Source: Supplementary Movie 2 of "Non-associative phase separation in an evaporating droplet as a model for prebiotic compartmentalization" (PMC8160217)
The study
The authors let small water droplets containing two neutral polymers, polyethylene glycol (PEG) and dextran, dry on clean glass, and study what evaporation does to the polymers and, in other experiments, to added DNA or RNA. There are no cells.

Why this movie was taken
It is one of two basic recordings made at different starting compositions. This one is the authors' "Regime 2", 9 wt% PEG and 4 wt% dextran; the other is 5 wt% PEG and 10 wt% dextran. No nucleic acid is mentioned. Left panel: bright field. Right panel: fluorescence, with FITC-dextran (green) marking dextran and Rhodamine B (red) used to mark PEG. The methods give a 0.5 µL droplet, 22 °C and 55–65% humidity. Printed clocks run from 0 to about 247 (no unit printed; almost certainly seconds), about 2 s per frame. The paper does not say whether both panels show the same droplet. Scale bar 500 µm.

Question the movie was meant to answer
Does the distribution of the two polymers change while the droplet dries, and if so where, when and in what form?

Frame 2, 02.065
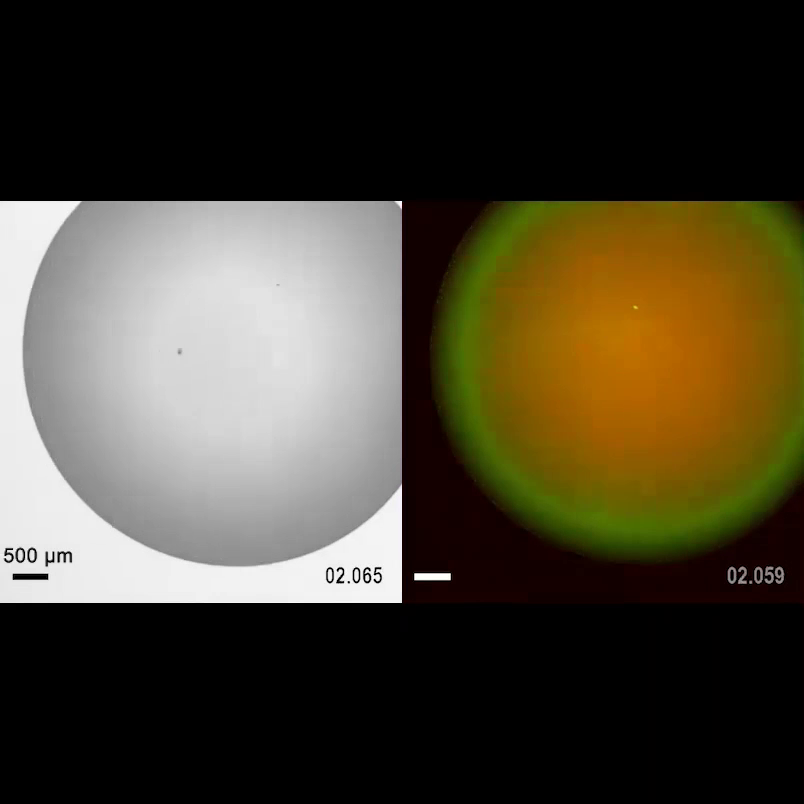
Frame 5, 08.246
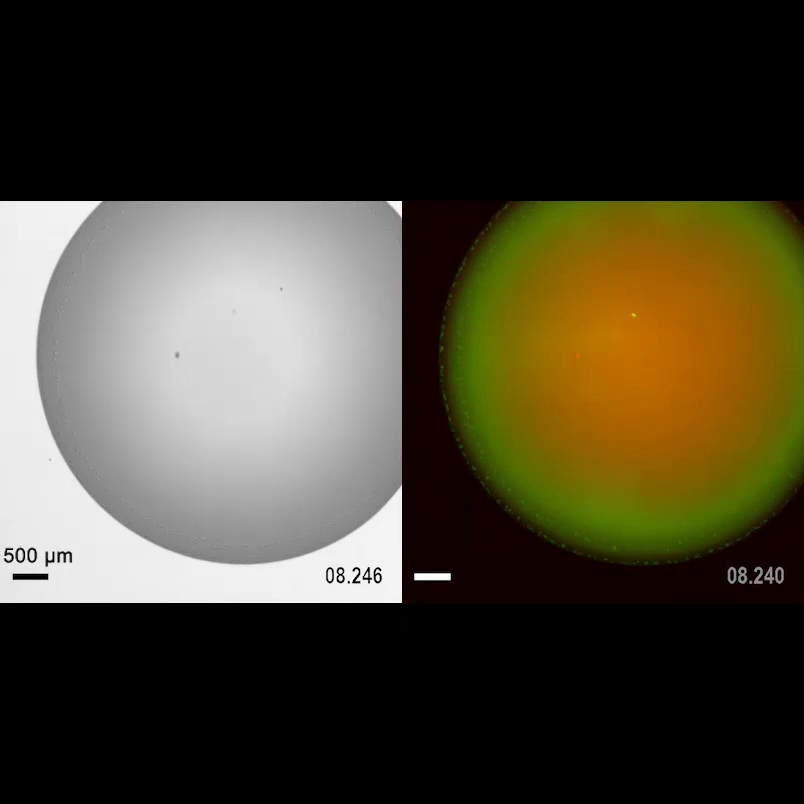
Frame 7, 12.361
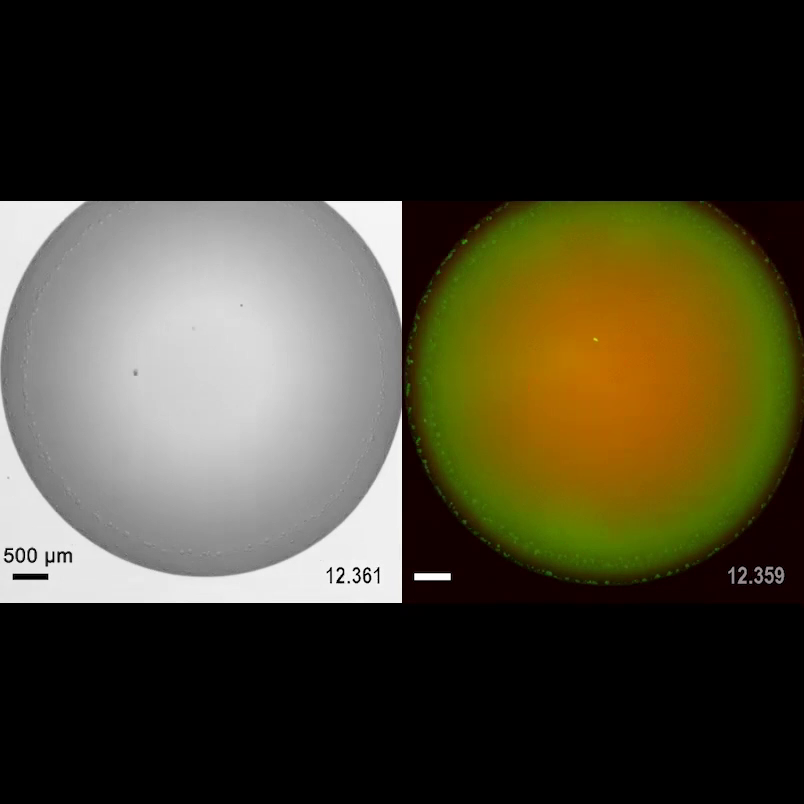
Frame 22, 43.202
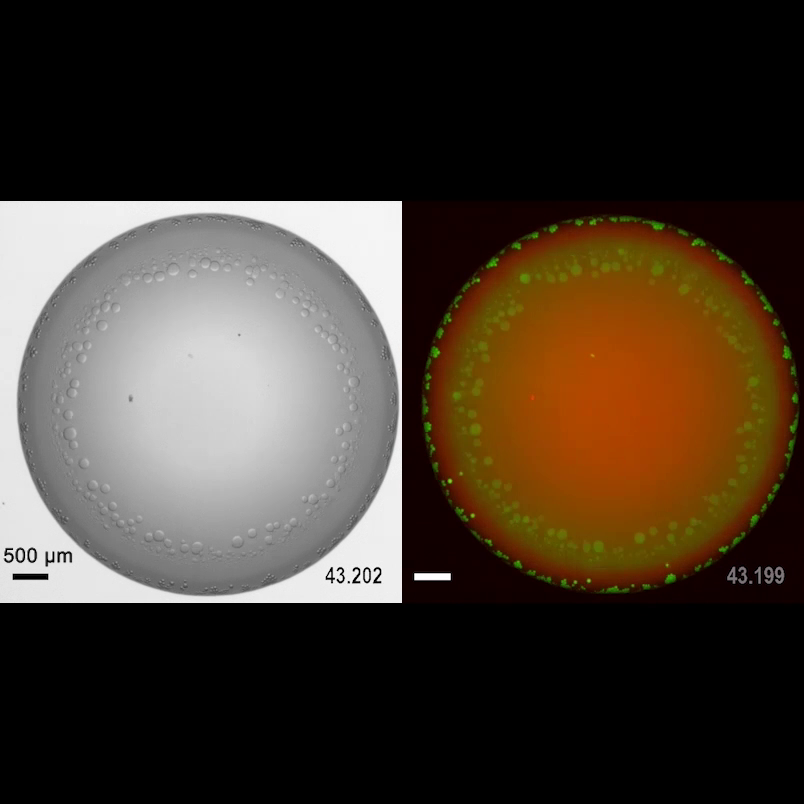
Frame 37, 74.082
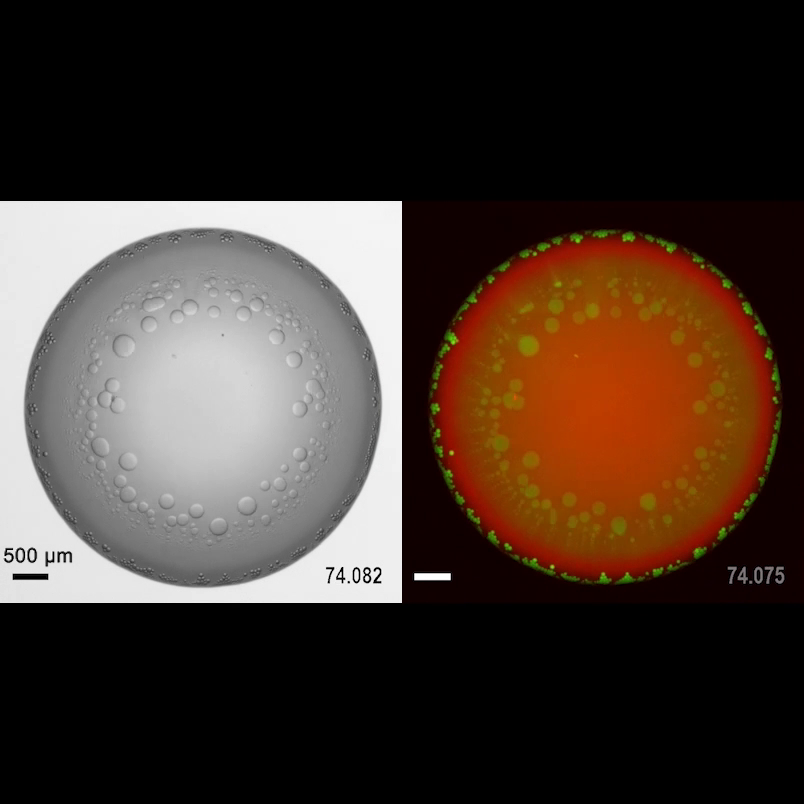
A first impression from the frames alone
The centre never forms its own dextran-rich drops, even late in drying. Seen: no resolved drop appears in the centre before the four main drops close over it, although the footprint has already shrunk strongly. Known: water loss should eventually push the whole mixture past the mixing limit. Inference: polymer diffusion over about 100 s covers only roughly 0.1-0.2 mm, while at 131 s the empty centre is still about 0.7 mm across and was wider before, so diffusion into the ring alone probably cannot keep the centre unsaturated. Either circulation continually exchanges central liquid with the ring, evaporation concentrates mainly the margin, or the centre is metastable and lacks nucleation sites. The last case would make it a supersaturated reservoir. The notes record the absence but do not explain it.

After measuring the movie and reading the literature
Drying drop's centre stays mixed until covered
As a small drop of two mixed polymers dries, separation starts at its edge and closes in, while the middle shows no visible drops of its own until the edge drops cover it; the paper already draws and plots this, and faster drying at the edge probably explains it, although nobody measured the middle's composition.

When a mixed PEG-dextran droplet dries, dextran-rich drops form first at its edge. The first reader noted that the middle makes none of its own and asked whether it is a supersaturated reservoir. No file here measures the middle's composition, so that question stays untested.

The absence is real at this resolution. In 12 tested frames a spot detector found no central peaks in six and one or two in the other six, probably debris though not all were traced, against 25-333 in the ring. Pasted spots of moderate contrast were recovered fully in 11 of 12 frames. Fainter ones were often missed after about 133 s. By eye, five of five other movies show the same order, one with only part of the droplet in view.

The argument for supersaturation is weaker than stated. It uses footprint shrinkage and a 0.7 mm gap. By the printed bar, a 0.5 µL droplet would be 2.8 mm in radius and 0.04 mm high; the supplement gives 0.96 mm and 170 µm, and Fig. 1e carries a bar about twice as long for the same recording. The gap was probably 0.24-0.33 mm, which diffusion relaxes in roughly 25-95 s. The exact correction is uncertain: rescaled, the clear disc closes at 3.3-4.6 µm/s, below the paper's 6.

Evaporation is concentrated at the rim, and the centre thins partly through outward flow, which does not concentrate it. With the paper's numbers and a 1.14-1.2 fold distance to the binodal, an unstirred centre crosses at about 87-130 s, or 150-195 s for a 200 µm drop. By 117 s the clear disc is a fifth of the footprint radius. A mostly undersaturated centre overrun by incoming drops is thus the likeliest reading. Against it, the lower estimates leave 30-70 s before closure, full stirring would bring crossing earlier, and the inward flow inferred by the authors is left out.

Three tracked specks kept their spacing to frame 44, showing no stirring but perhaps stuck to glass. Later, green rises slightly in the centre and smoky streaks appear, so a fine emulsion is not excluded.

The source paper already draws this centre as its single-phase region and plots its shrinking radius, with rim evaporation and Marangoni flow as explanation. A later paper repeats the sequence on clean glass. Nothing new is established about the centre; the likely scale-bar mismatch is a useful by-product.

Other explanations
All untested as causes.
1. Metastable centre for tens of seconds at the end, important contributor: about 15%. For: the lower crossing estimates precede closure. Against: central specks offer surfaces, and close drops act as sinks.
2. Circulation exchanging central liquid with the ring, non-exclusive contributor: about 25%. For: the authors infer inward flow and outward counterflow; streaks cross the centre late. Against: three of three tracked specks kept mutual spacing within about 3% from frame 20 to 44, though they may be stuck to glass.
3. Fine unresolved drops, mainly after 133 s: about 15%. For: poor detection late, rising green, haze. Against: no visible coarsening before closure.
4. Wide-field or compression artefact: under 5%. Against: both channels agree and pasted spots are recovered.

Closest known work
Nearest: PMC8160217 (source, opened): same recording, defines and plots the shrinking single-phase centre. Left over: whether the centre stays unsaturated, which this work does not measure either.
PMC10847435 (passages opened): on clean glass repeats rim nucleation, inward movement and one core; differs in its oil-wetted substrate and proteins; no treatment of central saturation seen.
PMC8954583 (passages opened): dilute dextran-PEG droplets, dextran first at the periphery; differs in long dextran (500k), low concentration and a wettability explanation.
PMC10515642 (opening only): separation by water vapour uptake in ethanol-siloxane drops; different chemistry and site.
Ouzo-droplet rim nucleation, cited by the authors: not opened.

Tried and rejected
Speck tracking as a flow probe: usable to frame 44 only; later it jumps, and specks may be stuck.
Absolute dextran from green intensity: thickness, bleaching, glare and display scaling are mixed together.
"Diffusion is too slow" as stated by the first reader: at 0.35 mm radius relaxation takes 210-420 s, but at the corrected 0.12-0.165 mm 25-95 s. This rescues diffusion only late; the wider early centre is still too large.
Late smoky streaks as hidden emulsion: not resolvable.
PEG-rich spots late inside the Regime 1 core: a different event, not used.

